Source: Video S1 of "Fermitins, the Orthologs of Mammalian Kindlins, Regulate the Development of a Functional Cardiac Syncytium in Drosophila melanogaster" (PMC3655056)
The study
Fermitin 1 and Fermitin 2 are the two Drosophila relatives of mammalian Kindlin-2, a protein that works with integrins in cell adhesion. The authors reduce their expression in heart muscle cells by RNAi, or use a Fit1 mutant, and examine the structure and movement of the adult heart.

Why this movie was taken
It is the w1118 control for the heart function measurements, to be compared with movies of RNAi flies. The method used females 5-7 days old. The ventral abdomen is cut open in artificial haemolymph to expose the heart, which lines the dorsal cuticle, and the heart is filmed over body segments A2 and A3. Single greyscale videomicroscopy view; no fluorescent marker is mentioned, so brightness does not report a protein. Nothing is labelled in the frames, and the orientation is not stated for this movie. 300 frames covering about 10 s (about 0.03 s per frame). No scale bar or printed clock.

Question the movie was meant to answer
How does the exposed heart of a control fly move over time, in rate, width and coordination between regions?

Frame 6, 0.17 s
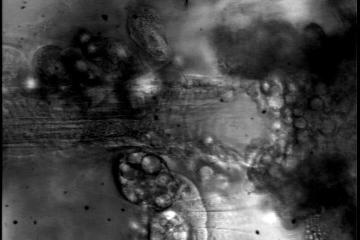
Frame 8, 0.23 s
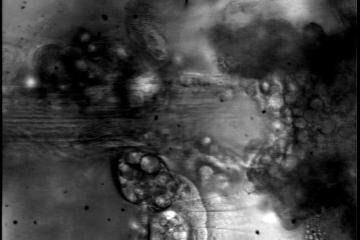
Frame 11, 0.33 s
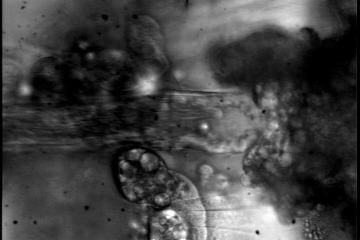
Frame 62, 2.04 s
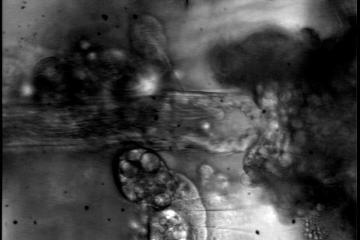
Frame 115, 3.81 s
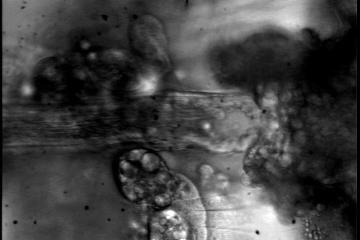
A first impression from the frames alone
The heart is drawn lengthwise before it narrows on every beat. Seen: while the open end is still wide (0.23-0.27, 3.71, 6.82, 8.56 and 10.00 s), tissue beside the striated end has made half or more of its lengthwise shift away from the open end but only a minor part of its inward movement. At half-excursion the lead is about 20 ms over the cycles. The striated end does not narrow before the open end, so early circular contraction there is a poor explanation. Known: the adult fly heart has circular cardiomyocyte myofibrils and a ventral longitudinal muscle layer, usually thought to be modified skeletal rather than cardiac muscle. Inference: the longitudinal layer may shorten in step with each beat and slightly ahead of it, or a contraction beginning outside the view may pull the tube. Rhythmic activation of that layer together with the heart would be worth establishing.

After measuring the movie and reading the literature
Lengthwise heart slide goes with wave direction
On every beat of this control fly heart the tissue slides along the tube about 20 ms before it moves inward, while narrowing spreads along the tube from the same end; in the one other heart where narrowing spread the opposite way the slide came late, which points to an ordinary travelling contraction, although its cause was not tested.

Untested first: no experiment here separates longitudinal muscle from cardiomyocytes, the start of the contraction lies at or beyond the left edge, and the uncoupled RNAi heart was not examined. What follows is timing, not cause.

The fly heart is a tube that pumps by narrowing. The first reader saw tissue slide along the tube before it moved inward, said the striated left end does not narrow first, and suggested the longitudinal muscle may act slightly ahead of the beat, or a contraction outside the view may pull.

The slide is real. A bright body on the left is halfway through its leftward excursion 32 ms before its inward one on 28 of 28 beats. Over inward-moving patches the lead is 21 ms in 12 of 12 beats. A granule in the open end shows it too. Both axes come from the same object and frame, so readout order cannot produce it. The heart leaves focus in the fastest frame, but objects across the field agree.

The supporting claim fails. The lower wall narrows roughly from left to right: -49 to -20 ms in the striated part, -12 to +1 ms in the open part, with one column out of order, and the open end's lower wall first bulges outward by one to two pixels. The far right has not moved when the rest has been carried left.

One result favours the reader. The slide is half done at about -42 ms, before most of the visible striated wall narrows; only the leftmost column is as early. So the narrowing within view does not fully account for it, and the wave must begin further left.

In six movies out of six, the sign of the lead matches the direction in which inward movement spreads. Five run left to right with leads of 6 to 42 ms; S11 is weak. S2 runs right to left and the slide lags by 16 ms in 12 of 12 beats. A longitudinal layer that always acts ahead of the beat would not predict this. But it is one heart, the two measures share data, lead size does not follow slope, and the slide's own onset shows no clear spread in S9, S5 or S4. The slide is leftward in all six, so it is not simply toward the initiating end; orientation is unmarked.

I infer, at 0.65, that a travelling contraction sets the lead. Which muscle supplies the force cannot be told.

The paper plots width and synchrony, not lengthwise motion, and states that direction varies. Helical fibres and longitudinal muscle are known. What is new is the measured lengthwise shift and its timing: modest, and probably ordinary wave mechanics.

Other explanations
1. Longitudinal muscle activated rhythmically slightly ahead of the heart. For: the lead on 28/28 beats; the slide precedes most visible striated narrowing. Against: lead absent and reversed in 1 of 6 hearts; stretch, not shortening, at the right. Shortening to the left of the view is not excluded. Probability 0.12.
2. Longitudinal muscle excited together with the passing cardiac wave, supplying some of the pull. Compatible with the best explanation and with all timing data; no activity reporter, untested. Probability as a contributor about 0.3.
3. Out-of-plane motion seen as a sideways shift. For: the fastest frame is defocused (frame 9). Against: many objects agree in direction and the shift persists when focus returns. A control with focus steps cannot be run. Probability 0.1.
4. Readout or blur. x and y come from the same object in the same frame, so line-by-line readout cannot create the lead. Probability 0.03.
5. Rigid movement of the whole preparation. x275-300 does not move in the early frame. Probability 0.02.

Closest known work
Nearest opened: PMC3655056 (source): the heart can contract in different directions (Fig 1 legend). Same hearts; left as new is only the measured lengthwise shift and its timing against narrowing in six movies.
PMC10822924 (opened, passages): helical heart wall muscle and ventral longitudinal muscle beneath. Anatomy; no beat-by-beat lengthwise motion in the passages read.
PMC10744189 (opened, passages): longitudinal muscle derives from alary muscle and is thought to be modified skeletal muscle; no test of rhythmic activity in the passages read.
Not opened, search openings only: PMC2944847, wave-like peristalsis in both directions in the mosquito heart; PMC6121077, alternating direction in mosquito; PMC5362267, intact fly heart function, not checked for axial motion.
Eight searches returned no report of this lead; openly licensed titles and abstracts only.

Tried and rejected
- TVL1 dense flow gave no output.
- Fixed-template tracking of the open walls failed at systole; replaced by frame-to-frame tracking per beat.
- Upper-wall tracks at x175-207 and lower x180 unstable, not used.
- Wave speed not claimed: no scale bar, 33 ms frames, delays below or near one frame.
- Shortening inside the view at onset: not seen at the right; within the left third the tracked objects were too uneven to say.
- S3 (uncoupled RNAi heart), where the wave should be disrupted, was not opened because of the five-movie limit; this test is missing.

